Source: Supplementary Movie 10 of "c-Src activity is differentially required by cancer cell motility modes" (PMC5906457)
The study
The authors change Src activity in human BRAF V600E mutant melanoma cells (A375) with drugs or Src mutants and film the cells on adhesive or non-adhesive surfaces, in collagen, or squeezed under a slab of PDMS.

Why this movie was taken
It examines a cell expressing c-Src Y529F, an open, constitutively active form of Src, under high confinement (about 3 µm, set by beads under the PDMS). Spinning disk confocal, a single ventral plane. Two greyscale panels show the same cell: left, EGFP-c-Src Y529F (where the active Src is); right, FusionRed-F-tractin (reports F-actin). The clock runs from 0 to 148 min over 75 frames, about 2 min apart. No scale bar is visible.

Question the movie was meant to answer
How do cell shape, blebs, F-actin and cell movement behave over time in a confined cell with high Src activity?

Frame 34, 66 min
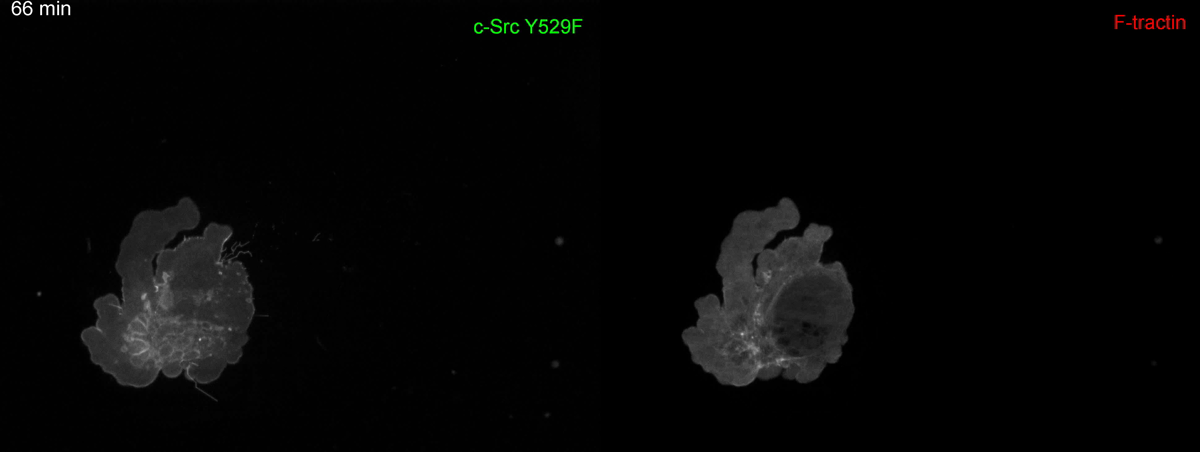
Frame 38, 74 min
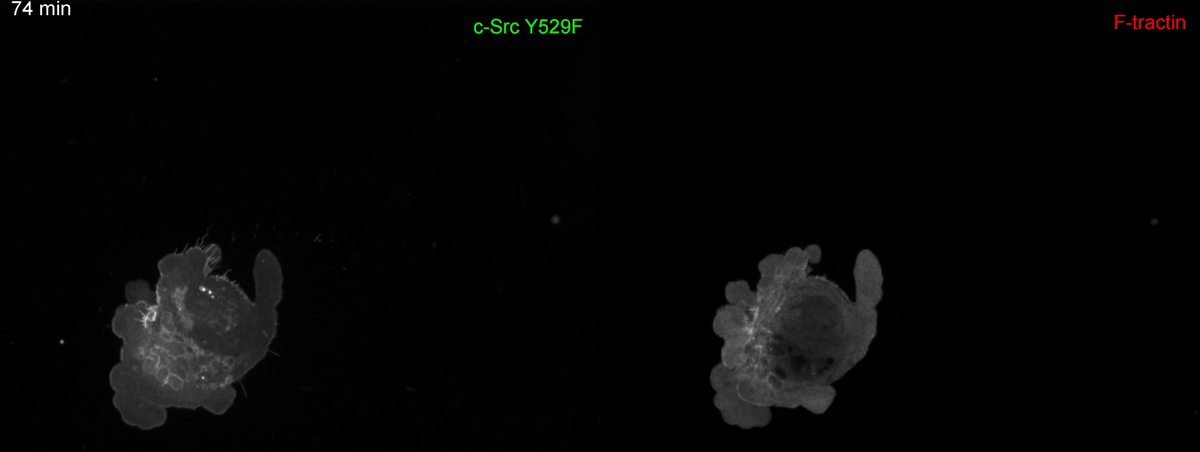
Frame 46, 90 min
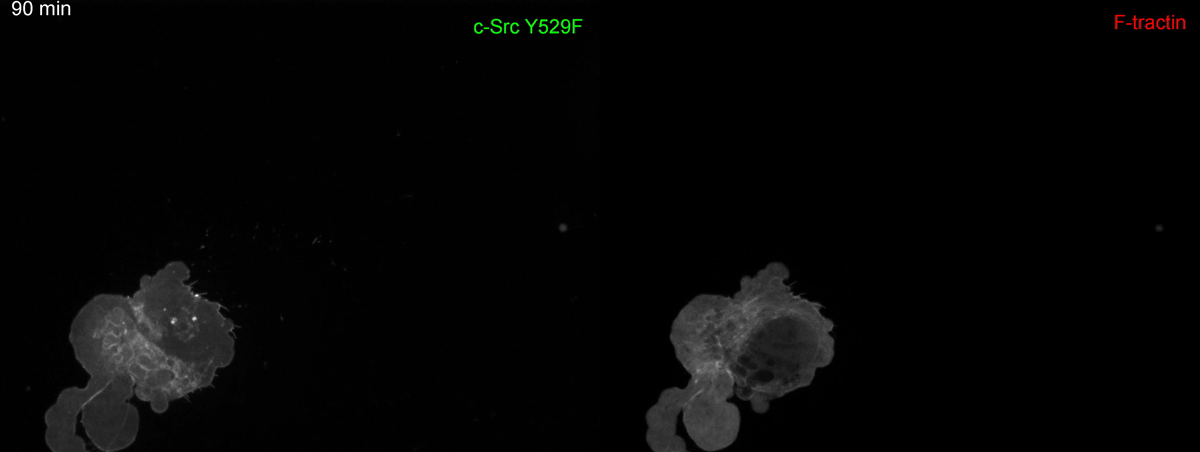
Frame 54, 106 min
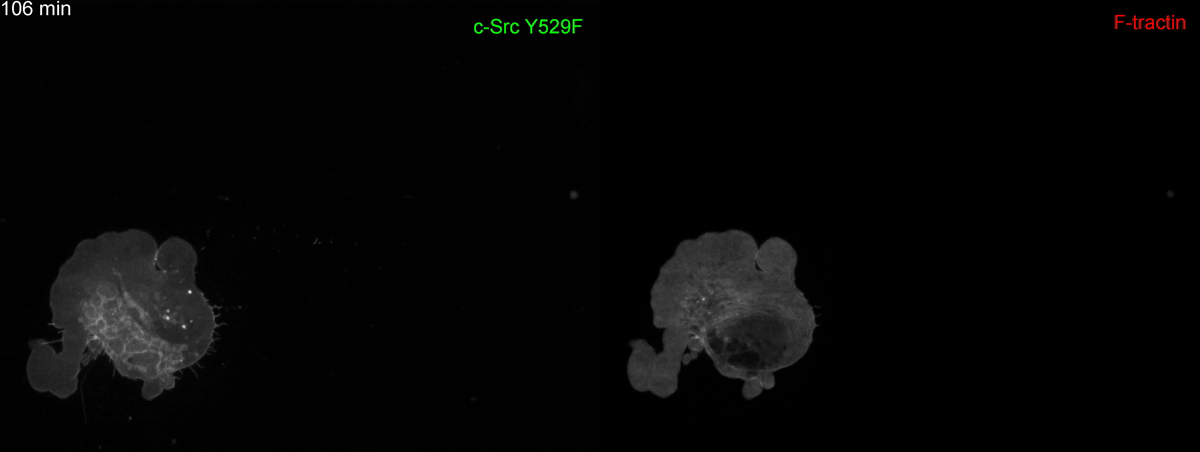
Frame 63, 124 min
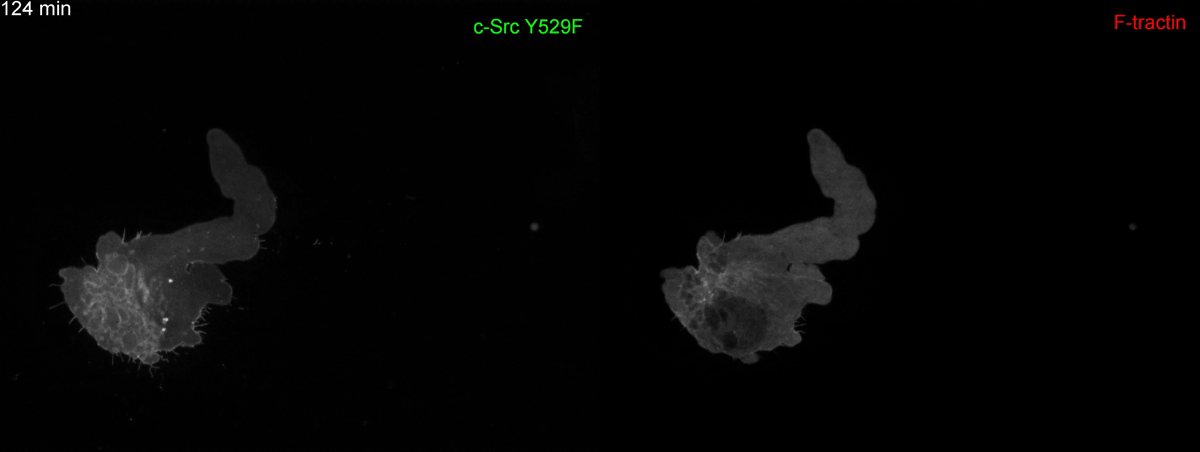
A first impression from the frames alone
Outflow may oscillate between two opposite sides for about half an hour, then lose the rhythm. Seen: the dominant outflow is on one flank at about 76-80 min, on the opposite side at 84, the flank at 88-90, the opposite side at 92-96, the flank at 100, the opposite side at 104-106, and a flank arm lengthens at 108. By 112-114 min an arm has emerged on another side, and longer-lived arms follow. A full swing takes roughly 8-12 min in the sampled frames. Inference: this may be a contractile relaxation oscillator in which cortex rebuilding on one side forces cytoplasm across and bursts the other. Related shape oscillations are known in weakly adherent and dividing cells. The notes describe exchanges but not a regular rhythm. Sustained oscillation would be a distinct way of failing to form a leader bleb.

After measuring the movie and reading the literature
Confined cell swaps sides, but no rhythm detected
One squeezed melanoma cell with overactive Src pushed its contents out first on one side and then on another for about half an hour, but the swaps were uneven and no more rhythmic than chance redirection of a fixed amount of material would give.

Two things could not be settled: a very irregular oscillator cannot be excluded in 36 min sampled every 2 min, and no mechanism was measured. With that said, a regular side-to-side rhythm is not supported, in one cell and one window.

A melanoma cell flattened under PDMS keeps nearly the same footprint, so whatever leaves one side must appear elsewhere. Segmenting every frame gives about 22,000 pixels throughout, except where an arm leaves the bottom of the field in seven frames of the window. With that area restored, the swaps are real: outflow is on the flank at 78-82 min, opposite at 84, flank at 86-92, opposite at 94-98, flank at 100-108 and opposite from 110. Two listed points are weaker: 76 min is balanced, and at 104-106 min the outflow is roughly perpendicular to the proposed axis. Return intervals are 8 to 16 min, not 8 to 12.

The best sine wave explains 30% of the window's variance on the proposed axis, where correlated noise fitted to this cell reaches 59% in its top 5% (p = 0.51; any axis p = 0.68). Body-fixed axes stay at or below 34%. The test can see rhythm: it finds a sinusoid carrying half the variance in over 80% of trials, and a relaxation oscillator in 87% with no jitter and 70% at 15% jitter, but only 39% at 30%.

The opposition of the two sides is not diagnostic in this cell. Halves correlate at -0.87, but so do halves cut along other axes, outside the window they correlate at about -0.8, and randomly rotating each frame gives -0.86.

Against this reading: five large reversals fall in the window (p = 0.036 for this window, 0.23 over all windows); the whole-movie direction autocorrelation has a weak bump at 10-12 min that I did not test; and halves in the other cells are less strongly anticorrelated.

None of three usable other cells (Y529F S12, EGFP S8, K295R S13) shows rhythm. S9 could not be segmented, and the Movie S10 file is this same movie in all eight compared frames.

The source paper plots the population form: Y529F cells rarely form leader blebs and show non-persistent 'kinesis', with direction autocorrelation near 0.3 at the first lag. Random contractility fluctuations are used to model bleb-driven polarization in zebrafish cells (PMC4328143). I infer irregular redirection of a conserved volume; that cortex rebuilding drives the swaps remains untested.

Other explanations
1. Contractile relaxation oscillator with modest jitter (about 4%). For: alternation, and an autocorrelation dip at 6 min. Against: no clear return peak in the window; a clean oscillator gives R2 of 0.41 or less in only 0.4% of trials, and 2.9% at 15% jitter.
2. Very irregular oscillator, jitter 30% or more, two or three cycles (about 12%). For: cannot be excluded, since 21-40% of such trials look like this; weak 10-12 min bump. Against: not distinguishable from random switching in 36 min at 2 min sampling; 0 of 3 usable other cells support it.
3. Clipping, drift or rotation creates the swings (about 1%). For: the flank arm is clipped in 7 frames, and the tracked network-to-nucleus direction turns by tens of degrees. Against: swaps are visible in the frames, persist after restoring the area, and appear at all three radii.
4. Aliasing of faster cycles (about 1%). For: the 84 min swap lasts a single 2 min frame. Not testable at this frame rate.

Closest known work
Nearest: PMC5906457 (opened): same cell type and condition; non-persistent bleb movement at population level (Fig 6e-j). What is left as new is only a frame-by-frame description of irregular side changes in one cell.
PMC4328143 (opened, passages): zebrafish progenitors; blebbing in unpolarized cells modelled as random spatial fluctuations in contractility that can be amplified into a stable bleb. Same: site choice treated as random. Differs: cell type, and contractility raised.
PMC9053814 (opened, passages): A375-M2 cells at 3 um include a 'no leader' class; no periodicity passage found.
PMC8253594 (opened, passages): ADF/cofilin loss slows bleb retraction and shrinks blebs; no oscillation passage found.
PMC4522647 (opened, passages): A375 cells need Eps8 bundling for large leader blebs; no oscillation passage found.
Shape oscillations of rounded or dividing cells are recalled from memory; searches did not return those papers and none was opened.

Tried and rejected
Fixed-axis, all-axis, any-window and body-fixed periodograms; three radii; autocorrelation; reversal counts; axis-preference test; half-plane correlations by axis; random-rotation surrogate; restoration of clipped area; sinusoid, jittered-oscillator and random-telegraph controls; companion movies S8, S12, S13. The network-to-nucleus body axis is noisy outside roughly frames 31-60, so image-fixed axes were primary. S9 rejected: segmentation failed. Not run: a null for the direction-autocorrelation bump at 10-12 min and for the body-fixed periodogram. Cannot be run here: faster sampling, or a myosin or calcium reporter in this cell.

